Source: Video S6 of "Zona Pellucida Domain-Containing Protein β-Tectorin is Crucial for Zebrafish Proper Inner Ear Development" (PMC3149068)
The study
The authors clone zebrafish β-tectorin, a protein with a zona pellucida domain whose mammalian relative is part of the tectorial membrane of the inner ear. They map where it is expressed, lower its level by injecting antisense morpholinos into 1- to 2-cell embryos, and examine the ears and swimming of the injected fish (morphants).

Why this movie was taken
It is part of the behaviour tests, in which fish are touched on the head with a glass tube at least 5 times. It shows one β-tectorin morphant at 5 days post-fertilization, from one of the groups the authors sorted by otolith appearance. Control morpholino-injected fish were filmed in the same test in a separate movie. Single bright-field view on an inverted microscope with a digital video camera; no fluorescent marker, so colours report no gene or protein. No clock or scale bar is visible in the two frames seen; frame interval and scale are not stated.

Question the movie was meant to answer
How, if at all, does a β-tectorin morphant respond to touch on the head?

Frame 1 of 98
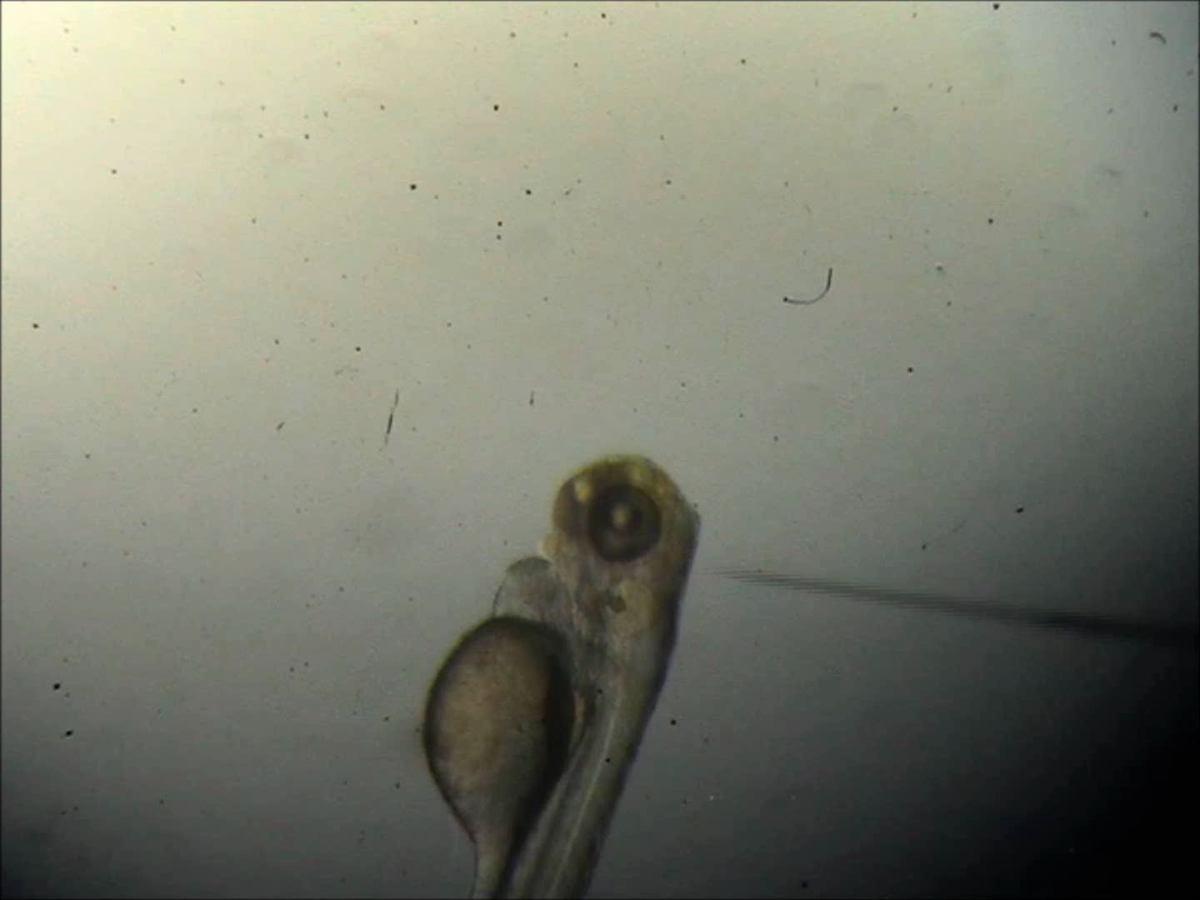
A 5-day zebrafish larva faces a test of two linked systems: touch-evoked escape and balance. Normally, trigeminal sensory endings in the head skin excite Mauthner and related hindbrain neurons, which drive muscle on the opposite side of the trunk into a fast C-bend, followed by swimming. Inner-ear hair cells, loaded by otoliths, also feed these neurons and keep the swimming fish upright. β-tectorin is probably part of the gel that couples otoliths to these hair cells, and in other work its morphants have abnormal, sometimes fused otoliths (PMC4360185). Because skin touch does not need the ear, a failed bend would point to a wider sensory, motor or health problem, whereas a bend followed by tilted or circling swimming would fit a vestibular fault.

The larva now rests on its side, one eye facing us, its trunk straight and no bend under way. The glass probe, blurred probably by motion, points at the back of the head but has not visibly reached it. The ear behind the eye shows only one distinct dark body, probably a single otolith where a normal ear has two, though a second could be hidden at this angle. The yolk is still large for this age, the pericardium looks swollen, and no inflated swim bladder is evident, so general delay or edema, as well as poor balance, could explain the posture.

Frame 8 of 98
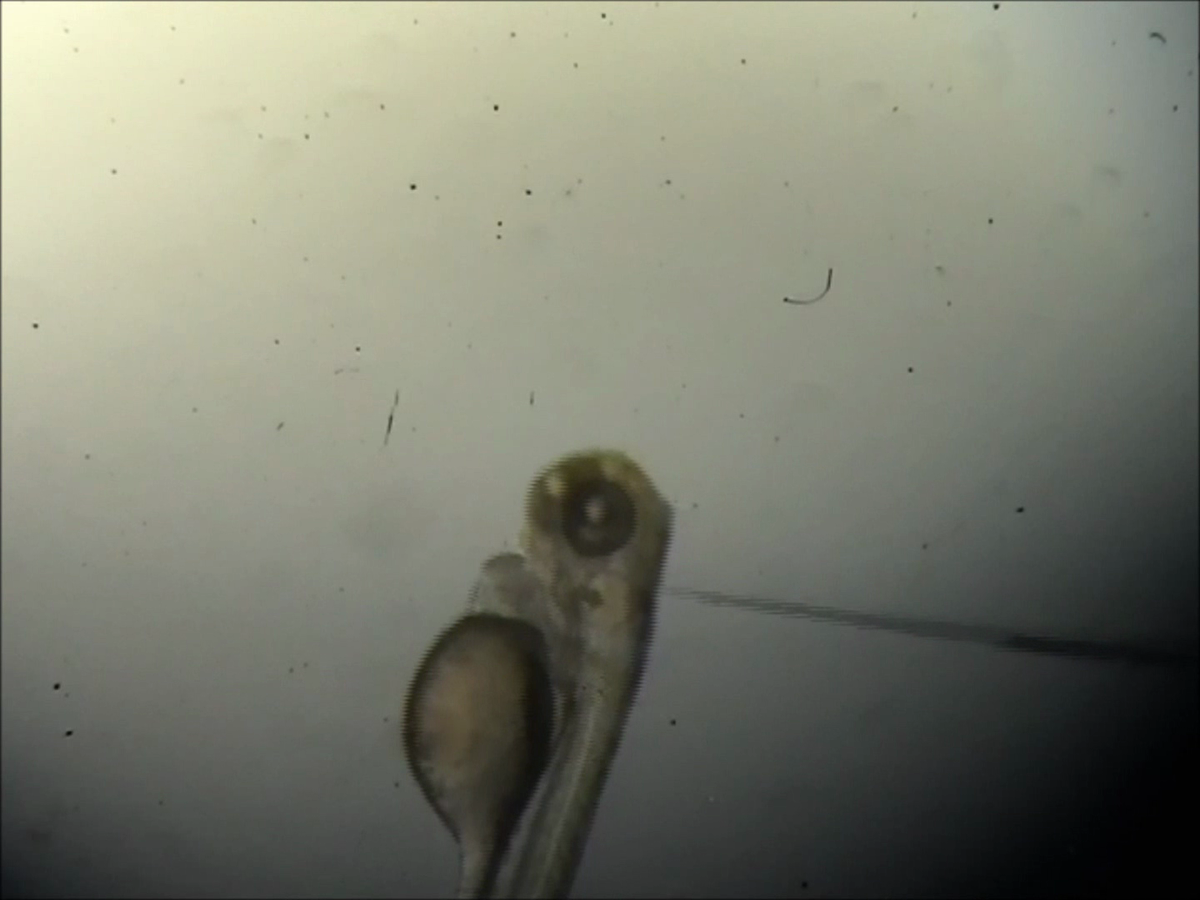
The larva is touched on the dorsal skin between eye and ear, probably over the front of the hindbrain, and shows no escape bend so far. The glass tip reaches the skin, then head, swollen pericardium and yolk all move away from it together over about three frames. The head has shifted by about a third of an eye diameter, the yolk and visible trunk by about a quarter, and the trunk stays straight, so this looks like a body being pushed and swinging on its hidden tail, rather than muscle contracting on one side.

In healthy larvae, a Mauthner-driven C-bend starts within milliseconds to tens of milliseconds of an effective touch, so at ordinary video rates it should already be apparent if this contact was strong enough. Trigeminal or nearby Rohon-Beard endings may not have reached threshold, or the hindbrain, motor neurons or muscle may not have responded. An ear defect alone would not readily explain this. One gentle push, with the tail out of view, cannot yet establish unresponsiveness.

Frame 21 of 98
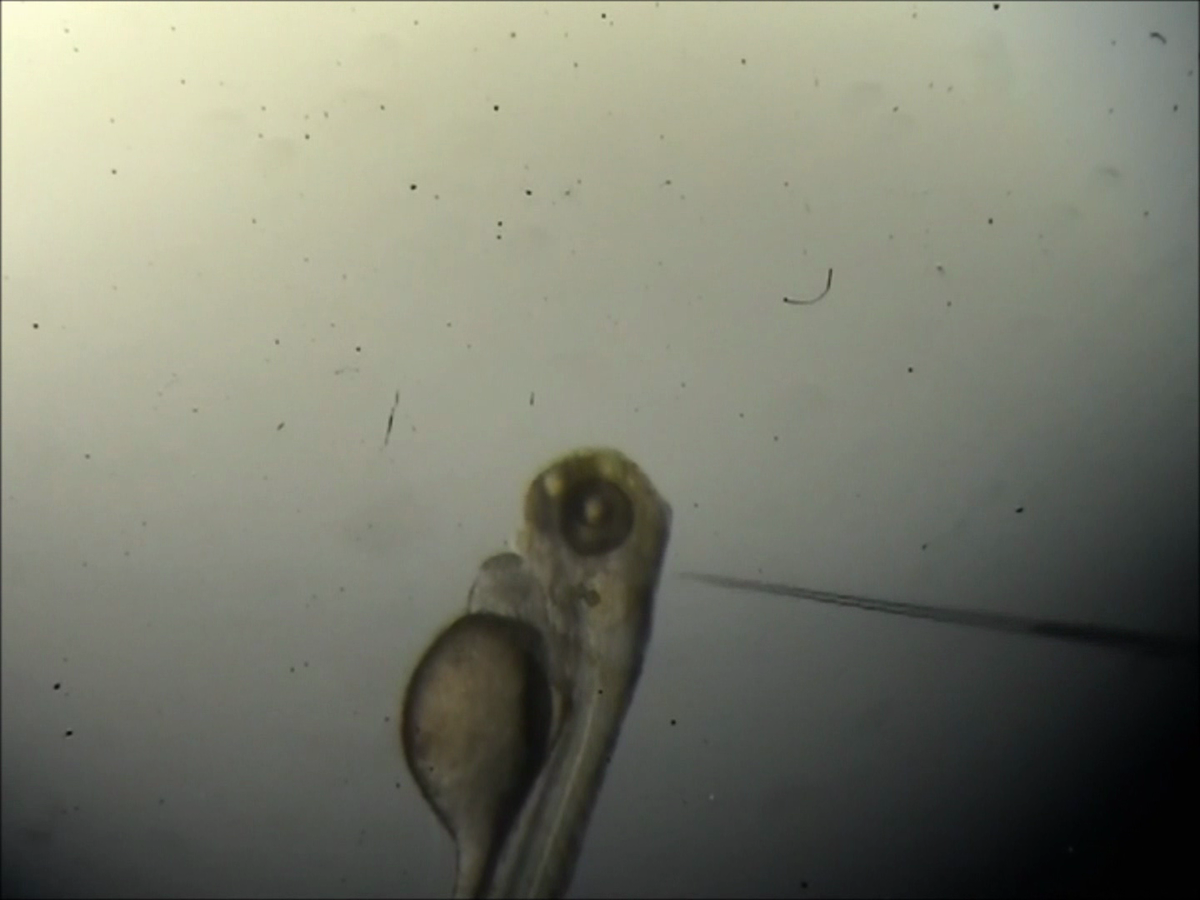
The larva makes no escape after the first touch: it neither bends its trunk nor swims off, and it does not right itself from lying on its side. The head, yolk and visible trunk finish moving one frame later, when the probe stops advancing, then stay almost still while the tip backs off a little and hovers near the hindbrain. A body that stops when the glass stops fits a passive push.

In other work, slower escapes that bypass the Mauthner cell start only tens of milliseconds later, so at ordinary video rates these too seem absent. The failure could lie in skin sensory endings, hindbrain drive or muscle, or the swollen larva may simply be weak. Its tissue remains translucent, which argues against widespread tissue death, but I cannot make out a heartbeat. No second contact is clear, so the later stillness is not another failed response.

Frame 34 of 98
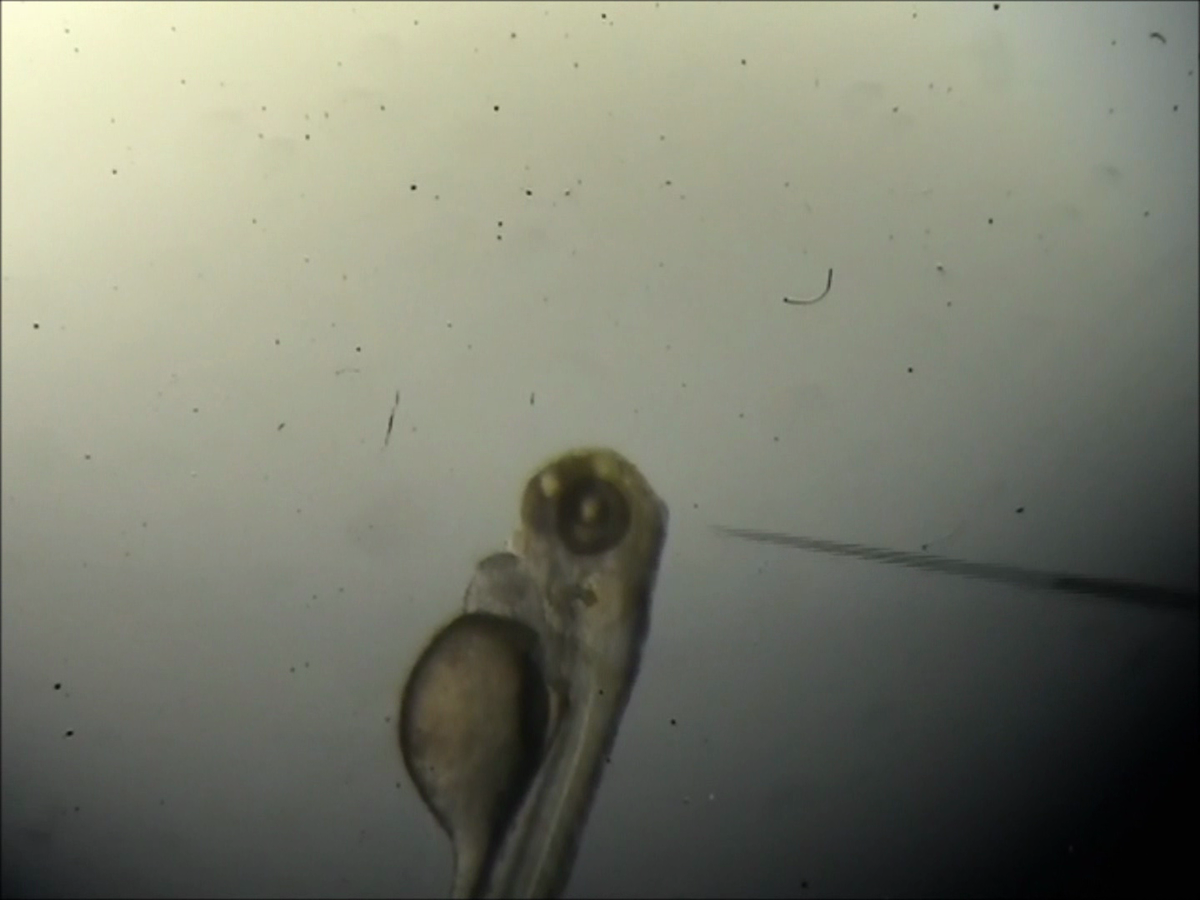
The larva fails to escape a second touch. The tip returns to the dorsal skin between eye and ear and nudges the whole visible body slightly toward the belly side. The head moves by less than a tenth of an eye diameter, yolk and trunk by slightly less, and the trunk stays straight. After the probe withdraws, the head drifts back by roughly a third of this small shift. A passive nudge with slight elastic return explains this better than muscle contraction, which should be faster and usually leads into swimming.

Two failures make a chance miss less likely. Habituation, in which repeated stimuli weaken the escape circuit, is a poor explanation because the first touch also failed. Both touches were light and landed on nearly the same skin, however, so they may have tested the same few sensory endings. Reduced excitability in the hindbrain or spinal cord, weak muscle, or general illness linked to the edema all remain possible. The probe now hovers farther forward without contact, so the current stillness is not a third failure.

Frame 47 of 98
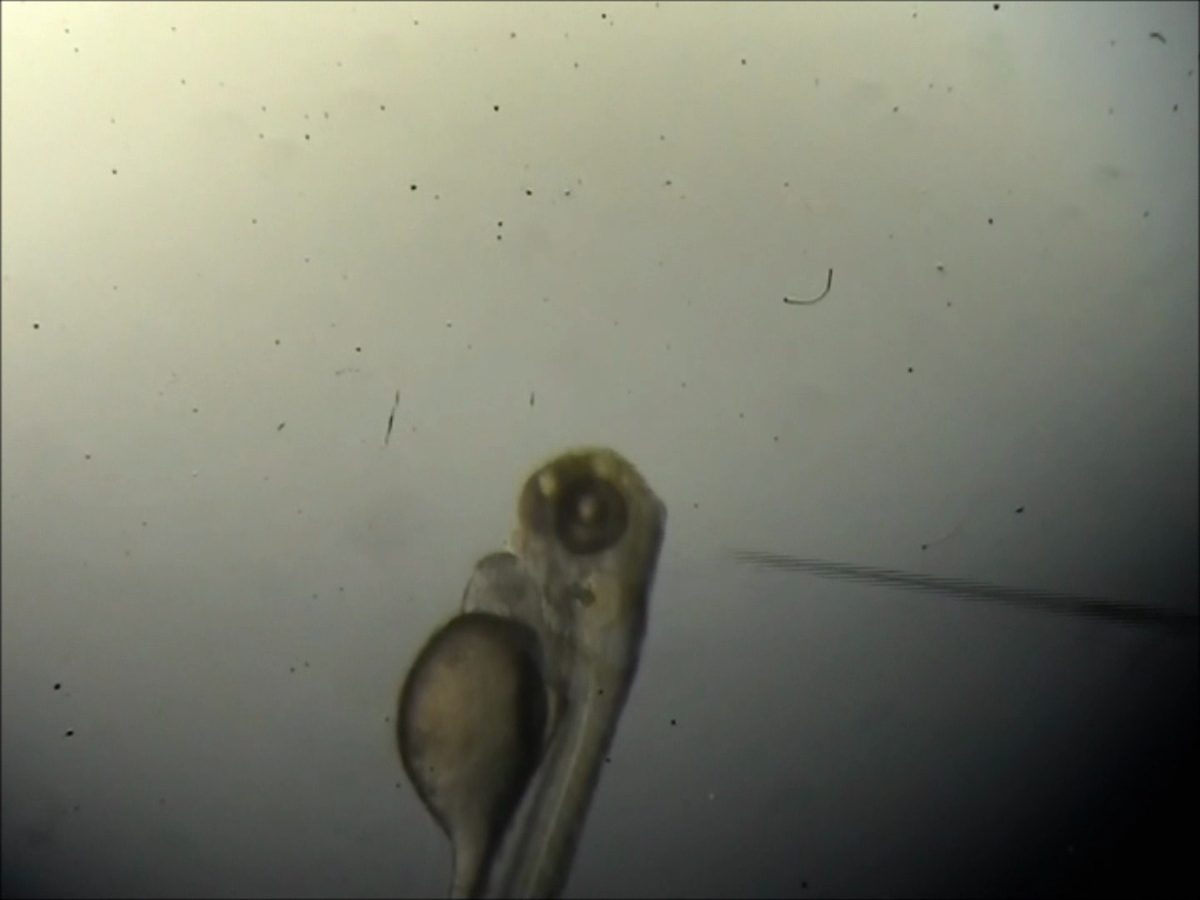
The larva also fails to escape a third, very light contact, this time farther forward on the head. The tip meets the dorsal skin about level with the eye, drifts tailward along it to between eye and ear, then withdraws. The head shifts by only a few hundredths of an eye diameter toward the belly and hardly springs back, while the visible trunk stays straight. The shift is so small that contact was probably a graze; the tip may have passed partly above or below the skin.

This site begins closer to the eye than the earlier touches, in skin that trigeminal endings normally supply in zebrafish larvae. A single insensitive patch near the ear is therefore a less likely explanation. A broader loss of skin sensation, weak hindbrain or spinal drive, or failing muscle would all look the same here. The swollen pericardium and side-lying posture are unchanged, keeping general illness in play. A firmer touch, or any spontaneous twitch, would help separate sensory from motor failure.

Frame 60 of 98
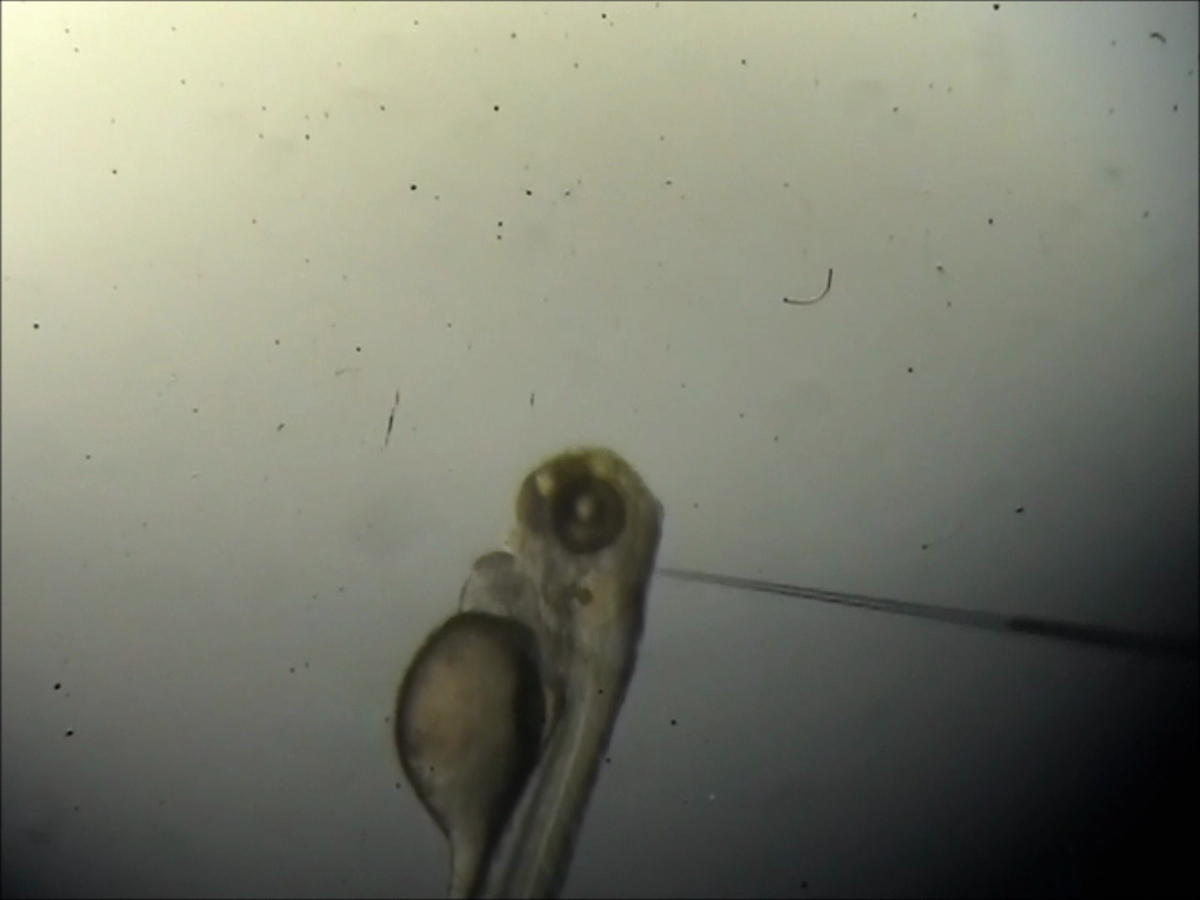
The larva receives what looks like a fourth touch on the head and again starts no escape. The tip returns to the dorsal skin between eye and ear and stays there for the last few frames. The head and pericardium shift barely perceptibly toward the belly, while the visible trunk stays straight. Most of this tiny shift comes while the approaching tip is still clear of the skin, so water moved by the glass, or slow drift, explains it better than either the touch or muscle.

The contact now outlasts a brief graze, yet it arrives slowly and barely dents the skin. In other work, many touch neurons fire mainly at contact onset, so a slow, light press may excite them weakly, and this trial adds only modestly to the earlier failures.

Before this contact, the larva also makes no visible twitch or righting attempt. Healthy 5-day larvae usually swim in spontaneous bouts, so this quiet leans toward low central drive, weak muscle or general illness over purely numb skin. Because the elapsed time is unknown and the tail is hidden, that remains tentative.

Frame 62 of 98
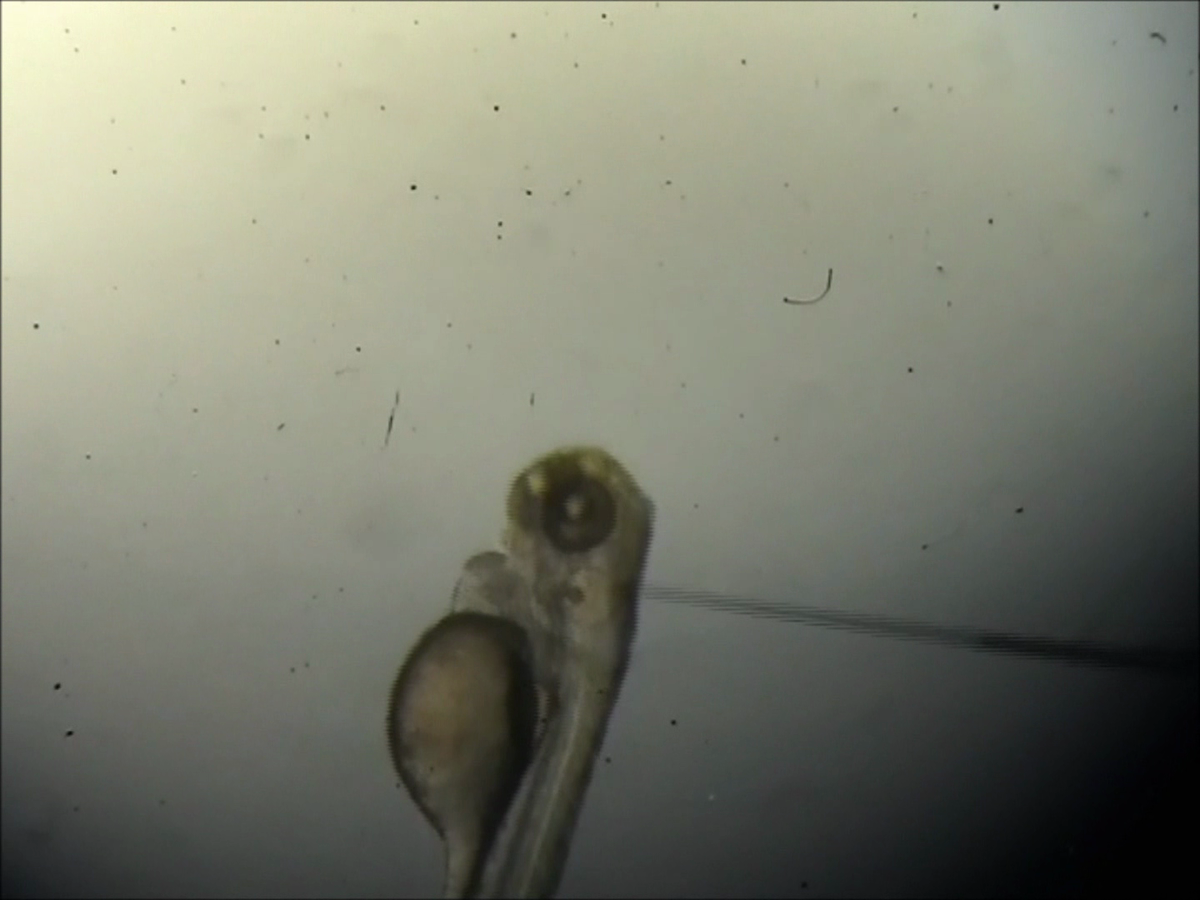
The larva is now pushed harder at the fourth touch site and still launches no escape. The tip presses in while sliding tailward to ear level. The head moves bellyward with it, the yolk moves less and the visible trunk least, as in a stiff body pivoting on its hidden tail. Left-right muscle contraction would not readily swing the head toward the belly, so the probe is the likelier cause.

I should correct my reliance on a straight trunk: in a side-lying fish, a C-bend would run largely toward or away from us, appearing as foreshortening, rolling or sudden loss of focus. None of these is visible.

The firmer, moving contact should recruit touch endings better than the earlier slow press, and jolting the head could also stimulate the inner ear. Continued silence would weaken the "too gentle" explanation, but the push is still under way and a later response remains possible.

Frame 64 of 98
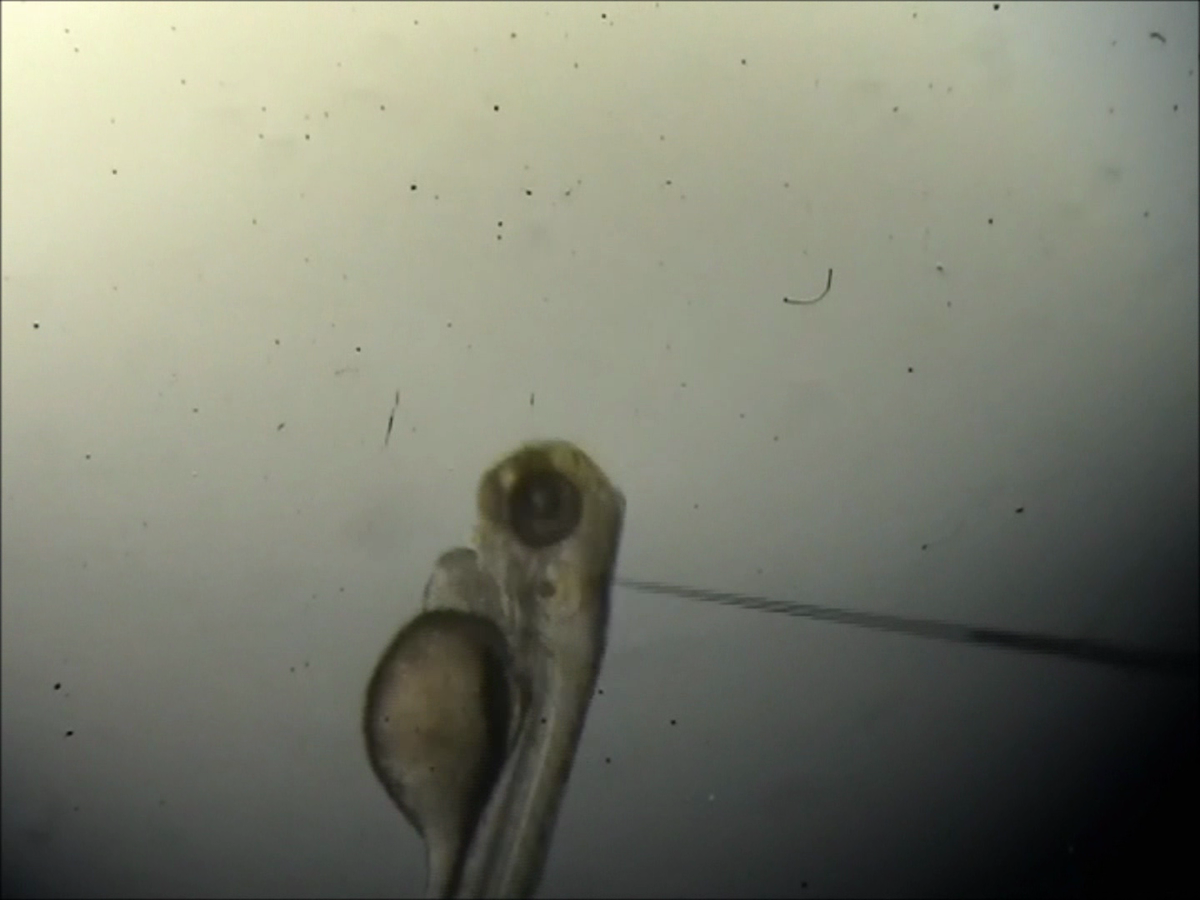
The larva still launches no escape as the firmer fourth touch continues, and it is carried toward its belly side with the probe. The tip stays at the dorsal skin near ear level. Head, pericardium and yolk travel with it, mostly in a single frame step before slowing, and the animal does not dart beyond the tip's reach.

The visible trunk moves about two-thirds as far as the head, much as it did when the push began. A stiff body swinging around its hidden tail fits this, though some sliding of the tail is possible. The trunk neither foreshortens nor loses focus, as a C-bend toward or away from us should make it do. The eye's bright centre dims sharply during the step, probably because the push rolls or lifts the head slightly, but this is not enough to show muscle activity.

A push that displaces the whole body should be a stronger stimulus than the earlier grazes, so weak contact alone is now a poorer explanation. Sensory, central and muscle failure remain unseparated.

